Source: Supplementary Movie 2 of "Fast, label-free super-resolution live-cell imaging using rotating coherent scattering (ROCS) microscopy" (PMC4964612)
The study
The authors develop a label-free microscope in which a 488 nm laser lights the sample obliquely, by total internal reflection, from all directions around a circle during each exposure. They try it on living mouse macrophages and on helical bacteria.

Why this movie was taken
It is one of the live-cell recordings of an untreated J774 mouse macrophage on a coverslip, interacting with 350 nm silica (SiO2) beads. There is no dye: grey level is scattered laser light, bright where refractive index changes locally close to the coverslip and dark where it hardly changes. Thin protrusions at the cell edge are filopodia; beads also scatter light, but no label marks which spots are beads. Single panel, recorded at 63 Hz (16 ms exposure). The printed clock runs from 0 to 9.984 s; only about half of the 626 frames are distinct, so the image changes about every 32 ms. Scale bar 2 µm.

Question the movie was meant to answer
What do the filopodia, the cell edge and the cell interior do over about ten seconds, and on what time scale?

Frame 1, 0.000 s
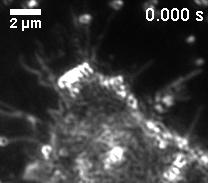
A J774 macrophage, a phagocyte that finds particles by touch, is spread on glass with part of its edge and underside in view. In macrophages generally, filopodia are membrane tubes around bundled actin: polymerisation at the tip extends them, while retrograde actin flow and motors pull them, and anything stuck to them, back toward the cell. Behind them the actin cortex shapes the edge, and vesicles and other organelles move within a crowded cytoplasm. The recording asks which of these parts move within tens of milliseconds and which need seconds.

At the start the cell is already well spread and probing. Thin filopodia, several of them 2 µm or longer, radiate from the margin; some are straight, as expected of a stiff or taut bundle, and others are curved, so probably slack or only partly attached. Compact scatterers lie off the cell, some near filopodia, and could be silica beads, though scattering alone cannot identify them. The margin scatters strongly in clusters, most of all at one blunt corner, where folded membrane, dense adhesive cortex or gathered beads are all possible. Just behind that corner the cell scatters weakly and evenly, suggesting a thin, organelle-poor lamella, while deeper in, a mottled texture and a few intense bodies probably mark vesicles, other organelles or ingested beads. One frame cannot show which parts are moving.

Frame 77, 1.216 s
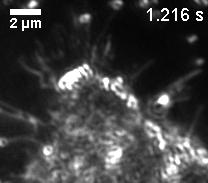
Over this first second, the macrophage's cytoplasm and free protrusions move quickly while most of its shape holds. The interior mottling changes at each sampled step, about 0.2 s apart, probably because vesicles and other organelles jostle thermally and through motor activity; coherent interference exaggerates small displacements. The largest interior body stays near its place, so it is probably confined.

Beyond the blunt corner, a filopodial segment about 1.4 µm long appears within the last 0.2 s. Actin polymerisation, typically well below 1 µm/s, is too slow for this, so an existing filopodium probably swung into the illuminated layer near the glass. The left-hand filopodia and the long right-hand one barely move, consistent with tethering or stiffness.

Near the long filopodium's inner end, a lobed scatterer becomes one intense spot without approaching the cell: probably a bead or membrane settling closer to the glass, not retrograde transport. The nearby lower right margin loosens into a broader, diffuse band, perhaps a small membrane ruffle.

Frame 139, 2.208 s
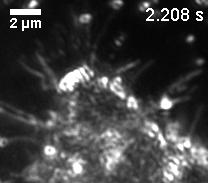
The macrophage's most mobile parts this second are a swinging filopodium and its lower-right margin. The filopodial segment beyond the blunt corner pivots about 45° toward the right-hand margin, its outer end travelling roughly 2.5 µm. Most of the sideways sweep is over by 1.73 s, and its length changes little. This supports the earlier reading that an existing filopodium swung in; a loose base driven by thermal bending or cortical forces could explain it. Meanwhile diffuse scatter spreads up to 1 µm beyond the lower-right margin by about 1.5 s, then rounds into a patch. That is too fast for actin assembly alone, so probably a ruffle drops toward the glass.

From about 1.73 s, a scatterer appears beyond the filopodium, darts more than 1 µm between samples and reverses direction, as expected for a freely diffusing 350 nm bead. The intense spot by the long filopodium shifts only about 0.3 µm, so it is probably held, with no clear pull toward the cell.

Inside, a beaded column of scatterers appears behind the corner by about 1.5 s, and its brightest part moves about 0.3 µm inward while the corner itself recedes about 0.1 µm. The largest body keeps its place until about 1.86 s, then elongates and shifts about 0.2 µm away from the corner.

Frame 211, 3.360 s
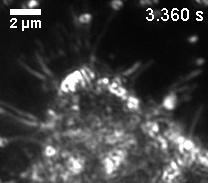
The macrophage now reworks its lower-right margin while the swung filopodium comes to rest. That filopodium's outer end barely moves, so the sweep has stopped and the end is probably held; its inner part fades, likely lifting out of the illuminated layer rather than depolymerising.

Between the margin and the intense spot, a short scattering element strengthens from about 2.6 to 3.17 s. By 3.36 s a faint strand lies there and a thin arc borders the formerly rounded patch, whose scatter spreads along the edge. A membrane fold or process reaching toward a bead would explain this, but contact is unproven. The spot stretches and shifts about 0.2 µm outward, mostly in the last 0.2 s, so it is not being reeled in.

Inside, the central body becomes compact again by 2.4–2.6 s, about 0.4 µm farther from the corner than at 2.2 s, and stays near there. The beaded column behind the corner also moves about 0.3 µm inward. Both could follow inward-moving cortex or motor transport, although a change of tilt near the glass could add to the shift. The darting scatterer leaves view by 2.78 s.

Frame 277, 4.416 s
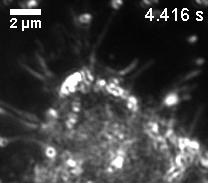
The macrophage keeps remodelling its lower-right margin while its blunt corner recedes about 0.1 µm. The thin arc and the strand toward the intense spot weaken by about 3.9 s. Just inside, an elongated scatterer is clearest near 3.52 s, then breaks up and rearranges around a weakly scattering pocket by 4.06 s. A small ruffle folding and moving in depth would explain this; a lasting grip on a bead is not supported. The spot stretches until 3.71 s, then becomes compact again, ending about 0.3 µm farther out than it began, so it is still not being drawn in.

The swung filopodium's inner part returns from about 3.9 s as a curve toward the blunt corner, while its outer end stays within about 0.2 µm. This supports lifting rather than depolymerisation. The long filopodium above the corner also scatters more strongly without growing, so probably it settles toward the glass.

Inside, the central body becomes more compact. The beaded column already present behind the corner brightens and gains a second lobe deeper in the cell by 4.06 s, either vesicles entering the illuminated layer or one elongated structure tilting into it.

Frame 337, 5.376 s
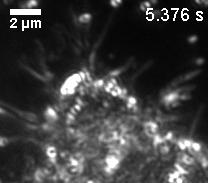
The macrophage pulls back a diffuse extension of its lower-right margin while the blunt corner recedes another 0.1 µm. Between about 4.5 and 4.75 s, the diffuse scatter that lay beyond this margin disappears, leaving a compact edge; a ruffle lifting off the glass or folding back would do this. From about 4.9 s a compact margin scatterer opens into a curl, and by 5.376 s neighbouring pieces form a continuous link. A rounded body about 0.5 µm across stays just inside from about 4.74 s. A vesicle or bead beneath the fold would fit, but uptake is not shown.

The intense spot dims and spreads from about 5.06 s, shifting less than 0.2 µm, while more of the long filopodium shows on its cell side. Probably both change height above the glass; retrograde pulling remains unsupported. The swung filopodium's outer part fades by 5.22–5.38 s as its inner part brightens, so that end may be less firmly held than I suggested.

Inside, the central body weakens near 4.74 s, recovers and ends about 0.4 µm sideways. The scatterers behind the corner become an oblique row, perhaps aligned vesicles, though interference could produce this striping.

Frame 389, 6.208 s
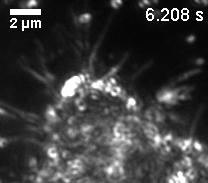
The macrophage's interior reorganises in a few tenths of a second while its left-hand filopodia hold and its blunt corner withdraws by 0.1–0.2 µm. That slow retreat fits cortical contraction or retrograde actin flow, neither of which is labelled here. The oblique row behind the corner stays put until about 5.8 s. It then breaks up, leaving a short hooked scatterer nearest the corner by 6.08 s and almost nothing further in by 6.208 s. Holding together and then failing fits one elongated organelle bending or leaving the illuminated layer, or an interference pattern, better than the separate vesicles I suggested. The central body loosens from 5.63 s and is diffuse by 5.79 s; a weaker patch remains near the same place, while a second patch brightens about 1.5 µm nearer the corner.

The lower-right curl spreads into faint stripes. The rounded body beneath it persists but becomes a ring with an off-centre bright point, so a vesicle or bead is still possible, without evidence of completed uptake. The swung filopodium fades and returns, ending straighter and steeper, which again favours motion in height. The intense spot edges roughly 0.3 µm cellward, mostly after 5.63 s; brief pulling is possible, but the shift is within its earlier wandering.

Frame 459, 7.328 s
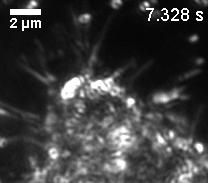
The macrophage's interior recovers structures it seemed to lose, so they probably changed height or orientation rather than dispersed. Behind the blunt corner, which recedes another 0.1 µm, the hooked scatterer persists and a weaker oblique row extends inward from it again by about 6.98–7.14 s. This favours an elongated organelle tilting through the illuminated layer, although interference remains possible. Deeper in, two bodies now coexist. The earlier central body is again a compact mass from about 6.4 s. The second patch, nearer the corner, brightens from 6.59 s, is striped at 6.98–7.14 s and becomes a rounded mass by 7.328 s; its stripes are probably coherent interference, not cytoskeleton.

The swung filopodium tilts toward the right-hand margin, its outer end shifting about 0.5 µm, mostly after 6.98 s, so it remains flexible. A compact left-margin scatterer fades by 6.78 s, perhaps as membrane lifts locally. From about 7.0 s diffuse scatter returns beyond the lower-right margin, possibly a new ruffle.

The intense spot dims, then returns elongated with its brightest part another 0.3 µm cellward. Together with the previous shift, this makes slow retrograde pulling more plausible, but its changing shape leaves drift or tilting possible.

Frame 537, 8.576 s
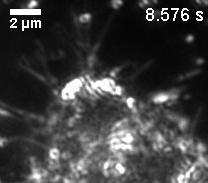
The macrophage extends a diffuse, curved lobe beyond its lower-right margin while its blunt corner recedes about 0.1 µm. The lobe strengthens steadily and gains a defined outer bank by 8.576 s, as expected of a ruffle or thin lamella spreading or settling toward the glass. Compact scatterers along the old margin fade behind it.

Behind the corner, the small scatterers nearest the right half thin out from about 7.7 s, leaving a smoother, weakly scattering zone. Organelles may have left the illuminated layer, or the cell–glass distance may have changed. The oblique row is clear at 7.74–7.94 s and weak by 8.38 s, again fitting tilt or height change.

The interior body nearer the corner keeps its place but changes texture at every sample, ending banded with a faint arc on its corner side: its contents or optical phase vary faster than it travels. The older body remains visible deeper in the cell. A thin strand inward from a compact margin scatterer becomes clearer by 8.16 s, perhaps a membrane fold or cytoskeletal bundle.

The intense spot moves another 0.2–0.3 µm cellward until about 7.94 s, then stops. Since 5.4 s it has covered about 0.6 µm at roughly 0.25 µm/s, inside the 0.1–0.3 µm/s cited for myosin II retraction of actin in J774 cells (PMC8975811). Pulling is plausible, though tilting is not excluded.

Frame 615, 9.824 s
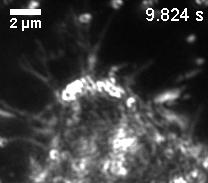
In this last interval the macrophage remodels the right half of its blunt corner while the left half keeps its shape and recedes about 0.1 µm. The broad scattering mass on the right splits into lobes from about 8.99 s and becomes a narrower, sloping row by 9.824 s. Folded membrane or cortex shifting near the glass would explain this, and interference probably contributes to the lobes. Beyond the lower-right margin, the diffuse lobe persists as a curved band, so this extension outlasts the earlier folds. From about 9.5 s faint scatter also appears just outside the edge between the corner and the compact margin scatterer, perhaps another small process.

Behind the corner, the weakly scattering zone persists, so its clearing lasts beyond the subsecond organelle flicker. The interior body nearer the corner stays within a few tenths of a micrometre, but its bands merge into a compact mass by 9.6 s, again favouring internal or height changes over transport. The strand from the compact margin scatterer loses continuity by 9.2–9.4 s, so a transient fold is likelier than a stable bundle.

The intense spot elongates, its brightest part moving about 0.4 µm outward, mostly after 9.5 s, which argues against sustained retrograde pulling. The swung filopodium's outer end holds while its base bends into a steeper, clearer row, consistent with settling toward the glass.

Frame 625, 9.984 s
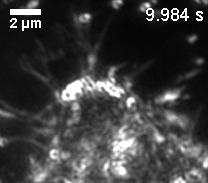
Over this last 0.16 s the macrophage's interior rearranges while most of its edge holds, which separates the two time scales most clearly. The body nearer the corner stays in place, but by 9.92 s its cornerward part has become a bent strand and its main mass has narrowed into an oblique band. By 9.984 s a faint arc extends from it toward the neighbouring scatterer near the margin. Small movements of its contents, exaggerated by interference, probably explain this, and one appearance of the arc does not establish a connection. Behind the corner, the fine texture changes at each step but the zone stays weakly scattering.

The blunt corner and most filopodia barely move. Just beyond the corner, separate scatterers merge into a curved process by 9.92 s, too fast for growth and more likely a slight tilt. Farther along the margin, the faint scatter outside the edge strengthens, probably membrane nearing the glass.

The intense spot loses scatter at its cellward end as its centre shifts about 0.1 µm outward, so part of its recent outward movement may be a redistribution of scatter. Across ten seconds, no filopodium clearly grows, and the one possible pull on the spot was reversed.

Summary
A macrophage finds particles with actin-bundled filopodia, while its cortex shapes the edge and organelles jostle behind it. This cell kept its filopodial array throughout, and no filopodium clearly grew. One swung about 45° between 1.2 and 1.7 s, too fast for actin assembly, then mostly flickered in height. The lower-right margin extended a diffuse patch by about 1.5 s, lost it near 4.6 s and formed another from about 7 s that lasted to the end, without proven uptake. An intense spot, possibly a bead, moved about 0.6 µm cellward between 5.4 and 7.9 s, then back outward, so it was not lastingly reeled in.

Beneath these events the blunt corner withdrew steadily, roughly 0.8 µm over ten seconds, while off-cell scatterers stayed nearly fixed, arguing against stage drift. The "central body" was two structures: the first shifted inward by about 0.5 µm near 2.2–2.6 s and probably ended almost 1 µm deeper; a second brightened from about 5.6 s nearer the corner, about 1.8 µm from it.

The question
The interior is fastest: its texture already changes between images 32 ms apart and loses about half its short-term correlation in 0.1 s. In the authors' fixed-cell recording the pattern hardly changes over 5 s, whereas a live cell filmed the same way keeps changing, so the flicker reflects living activity. Filopodia mostly stay tethered but can swing within half a second or tilt and flicker over tenths of a second to seconds. Margin folds rearrange over tenths of a second to seconds, whereas the blunt corner recedes at about 0.08 µm/s, clear only over seconds. Height changes and coherent interference can mimic movement, and unlabelled beads and organelles cannot be identified, so mechanisms and bead capture remain unresolved.

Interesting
1. A ring-like scatterer on the left margin moves about 0.5 µm into the cell, somewhat slower than the corner, and the first interior body also shifts inward. All could follow retrograde actin flow or local retraction. The displacements are fairly sure, the cause is not. Labelled actin and myosin or Arp2/3 inhibition would test it.

2. The spot's cellward run, about 0.25 µm/s, lies within the 0.1–0.3 µm/s cited for myosin II-driven retraction of filopodial actin in J774 cells after latrunculin (PMC8975811). Its reversal could mean slipping or release, but its changing shape also allows tilting. Fluorescent beads and optical-trap pulling would decide. By contrast, scatterers at the far ends of two filopodia, one above the corner and one at the left, stay fixed for ten seconds, held or stuck to the glass.

3. While the corner withdraws, the lower-right margin twice sends diffuse scatter up to about 1 µm outward. The cell could be retracting one region while extending a ruffle in another. My confidence is low, because membrane settling toward the glass would look similar. A membrane dye with height-sensitive imaging would separate these.

